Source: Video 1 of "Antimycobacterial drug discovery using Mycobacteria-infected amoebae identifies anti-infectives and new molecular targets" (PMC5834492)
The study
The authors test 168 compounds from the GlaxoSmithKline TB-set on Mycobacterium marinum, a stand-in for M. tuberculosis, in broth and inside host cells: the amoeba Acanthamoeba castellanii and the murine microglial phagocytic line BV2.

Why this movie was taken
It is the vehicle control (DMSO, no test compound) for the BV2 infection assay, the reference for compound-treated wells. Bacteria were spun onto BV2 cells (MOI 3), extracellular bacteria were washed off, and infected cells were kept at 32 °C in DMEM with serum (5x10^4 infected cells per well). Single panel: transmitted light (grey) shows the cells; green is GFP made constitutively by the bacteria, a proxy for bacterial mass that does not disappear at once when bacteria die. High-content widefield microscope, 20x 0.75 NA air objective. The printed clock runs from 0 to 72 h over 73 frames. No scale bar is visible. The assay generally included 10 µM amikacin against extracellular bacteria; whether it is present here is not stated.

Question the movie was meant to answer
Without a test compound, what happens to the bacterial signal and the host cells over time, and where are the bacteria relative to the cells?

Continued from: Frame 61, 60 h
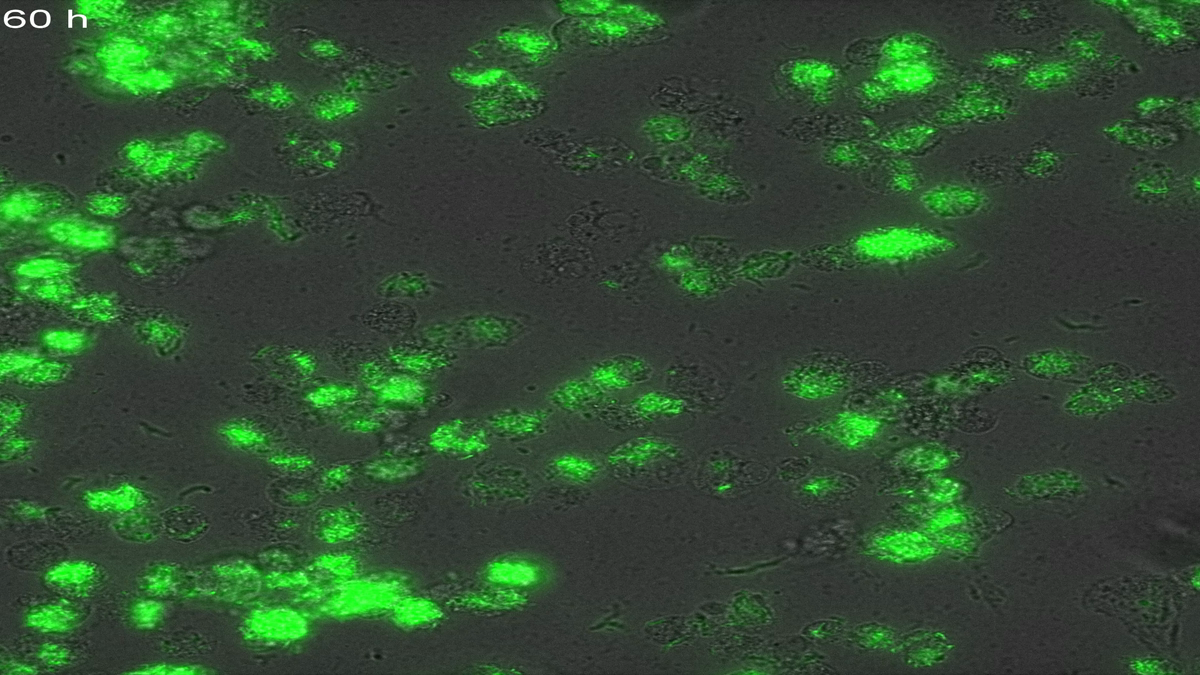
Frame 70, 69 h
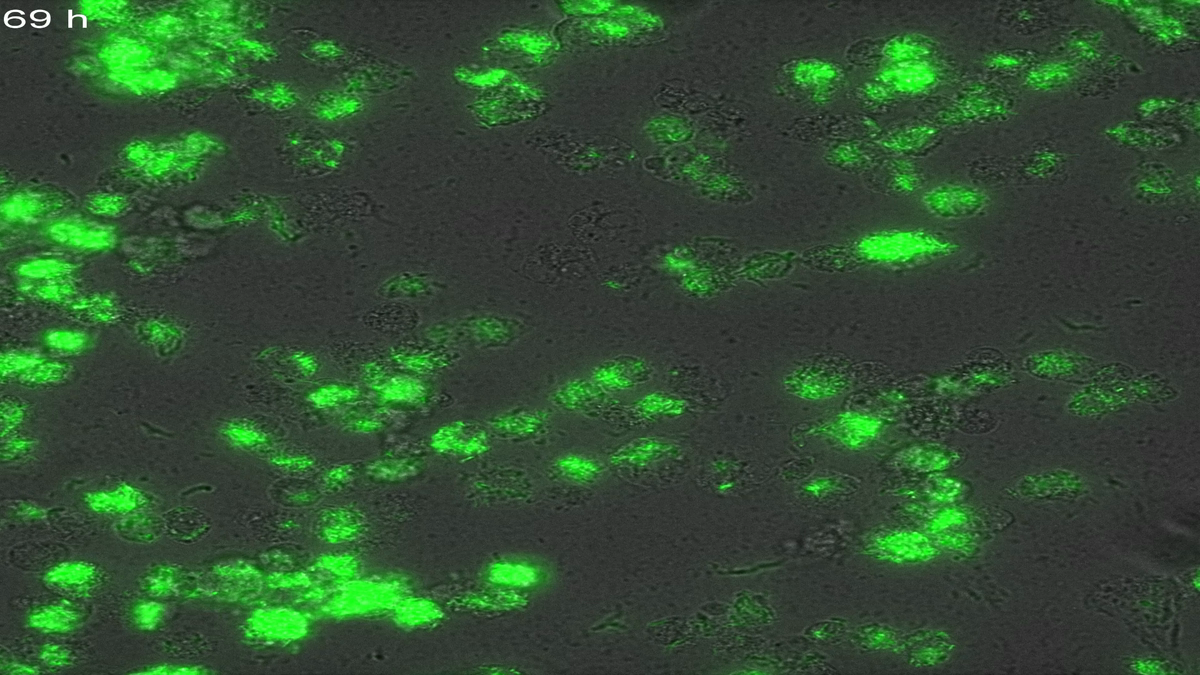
The hosts remain inert: no microglial cell moves, rounds up, divides or gathers bacteria between 60 and 69 h. Most corpses keep their granular texture and outline, including the paired rounded ghosts beside the lower-left bacterial patches. Only the thin, ballooned membrane around the former spindle-shaped cell, still faintly visible at 60 h, can no longer be made out, so dead hosts are breaking down very little without phagocytes to clear them.

The bacteria keep their positions and patch outlines, including the small bright cluster within a nearly unlabelled corpse and the dense spindle-shaped mass. They neither disperse nor seed visible growth in the open spaces, probably because mycobacteria adhere to one another and to cell remains. Their GFP still rises, by about 5% in typical unsaturated patches, roughly half the gain of the previous nine hours. Accumulation is thus slowing further, as nutrients run down or restriction tightens, though saturated cores hide part of any increase. A slow late rise still cannot by itself prove that the bacteria are dividing or alive.

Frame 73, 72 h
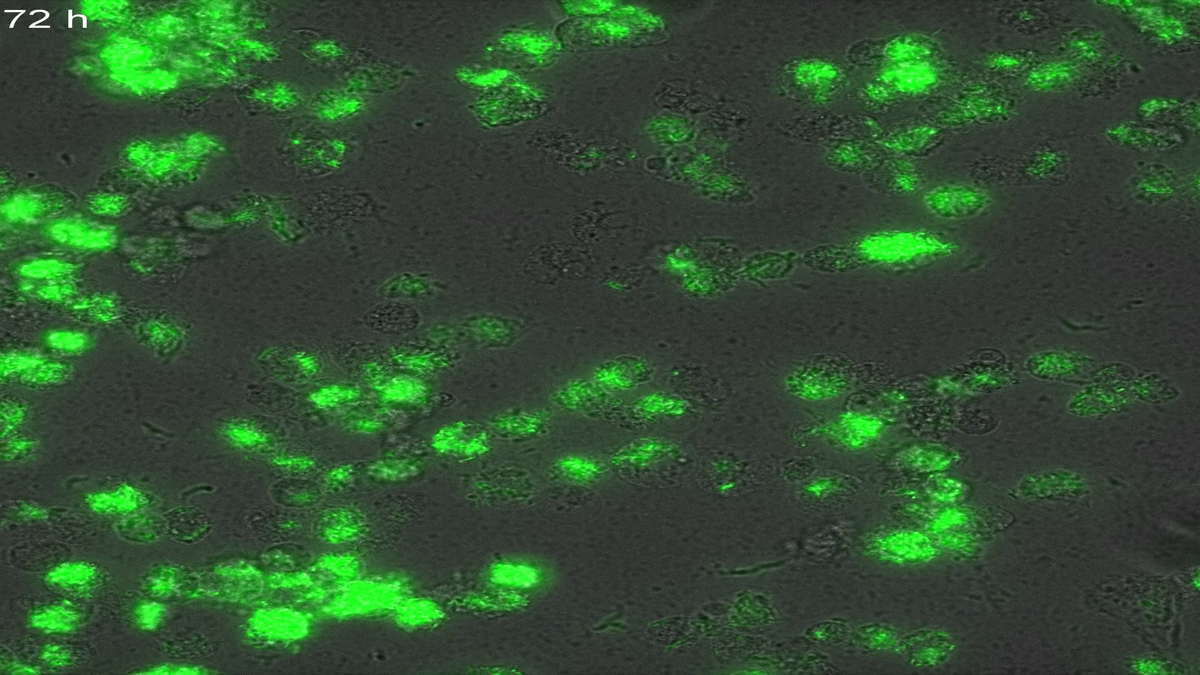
The movie ends with the hosts inert: no microglial cell moves, rounds up, divides or collects bacteria between 69 and 72 h. The pale corpses are still present, including the rounded ghosts beside the lower-left bacterial patches.

The bacteria keep the same patches within or against host remnants, with no cords or new colonies in the open spaces, and field GFP rises by only 1–2% in these three hours. Without a test compound, then, the host population collapses by about 42 h while bacterial GFP climbs to roughly three times its starting level. Most of that gain, about 2.6-fold, came while hosts were still alive; another fifth was added after 42 h in or on corpses, at an ever slower pace. Phagocytes that gathered clumps moved bacteria about, but movement within the field cannot raise its total, so growth is the likeliest source of the increase. The movie cannot tell whether amikacin, if present, or poor conditions slowed the late rise, or whether the remaining bacteria are alive. Culture stress alone is unlikely to explain the collapse, because BV2 cells in a companion well with an anti-infective compound survived 72 h; an uninfected control would still be needed to exclude a contribution.

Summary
BV2 microglia take up *M. marinum* but fail to contain it. At 0 h most hosts are intact, with very uneven bacterial loads, and some are already dying. From the first hours, infected hosts turn granular and lose their outlines one at a time, often within one or two hours. Their bacteria stay clumped in the remains. Between about 16 and 27 h, surviving phagocytes crawl into this debris and gather bacteria, and several collectors later die too. By 33 h few intact microglia remain, and by about 42 h none is recognisable. Bacterial GFP summed over the field rises throughout: about 30% in the first 9 h, 2.6-fold by 42 h and 3.2-fold by 72 h. The rise slows steadily, to about 6–7% per 9 h after 42 h, and late patches brighten in place within or against host remnants without spreading. ESX-1-dependent membrane damage probably drives much of the death, but nothing here tests it.

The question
The movie answers this largely. Without a test compound, the bacterial signal rises about threefold, fastest while hosts live, and keeps rising slowly on their corpses. Host collapse is clear: intact microglia dominate at 0 h, are sparse at 33 h and are absent after about 42 h. Bacteria begin mostly associated with intact cells and end in or on granular corpses, with few free between them. Widefield imaging cannot prove they are intracellular or identify their compartment. Stable GFP cannot show viability, some clumps moved in at the field edge, saturated cores hide some growth, and uncertain amikacin exposure clouds the late slowing. In a companion well with an anti-infective compound, GFP stayed low and BV2 cells survived 72 h, so culture conditions alone probably did not kill the hosts here; that well also started with less bacterial signal, and uninfected cells are still needed.

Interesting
1. Phagocytes that collect bacterial debris can then die. The left-edge phagocyte wraps around a bright clump by 24 h and ruptures at 32–33 h, and the long, thin cell that swept up bacteria and debris comes apart at 36–37 h. Scavenging may spread infection through a toxic meal, as reported for *M. tuberculosis* in human macrophages [PMC5319838]. I am confident of the sequence, but not the cause, since non-collectors die as well. Track collectors and non-collectors with a membrane-integrity dye, and compare ESX-1 mutants.

2. Microglia with little or no visible GFP also die, including the triangular cell and a rounded pair between 34 and 41 h. One dim cell left a small GFP streak in its remains, so some carried undetected bacteria; bystander toxicity or culture stress could explain others. The deaths are clear, the cause unknown. Use uninfected wells, medium transfer, confocal imaging, and caspase and membrane-integrity reporters.

3. Bacterial patches keep brightening after their hosts die, but ever more slowly: typical unsaturated patches gain about 30% from 42 to 69 h, with no visible cords. Corpses may support slow growth, with amikacin or exhausted nutrients as the brake, or stable GFP may accumulate without division. I am confident of the slow rise, but not its cause. Compare wells with and without amikacin, then measure colony counts and an inducible second reporter.

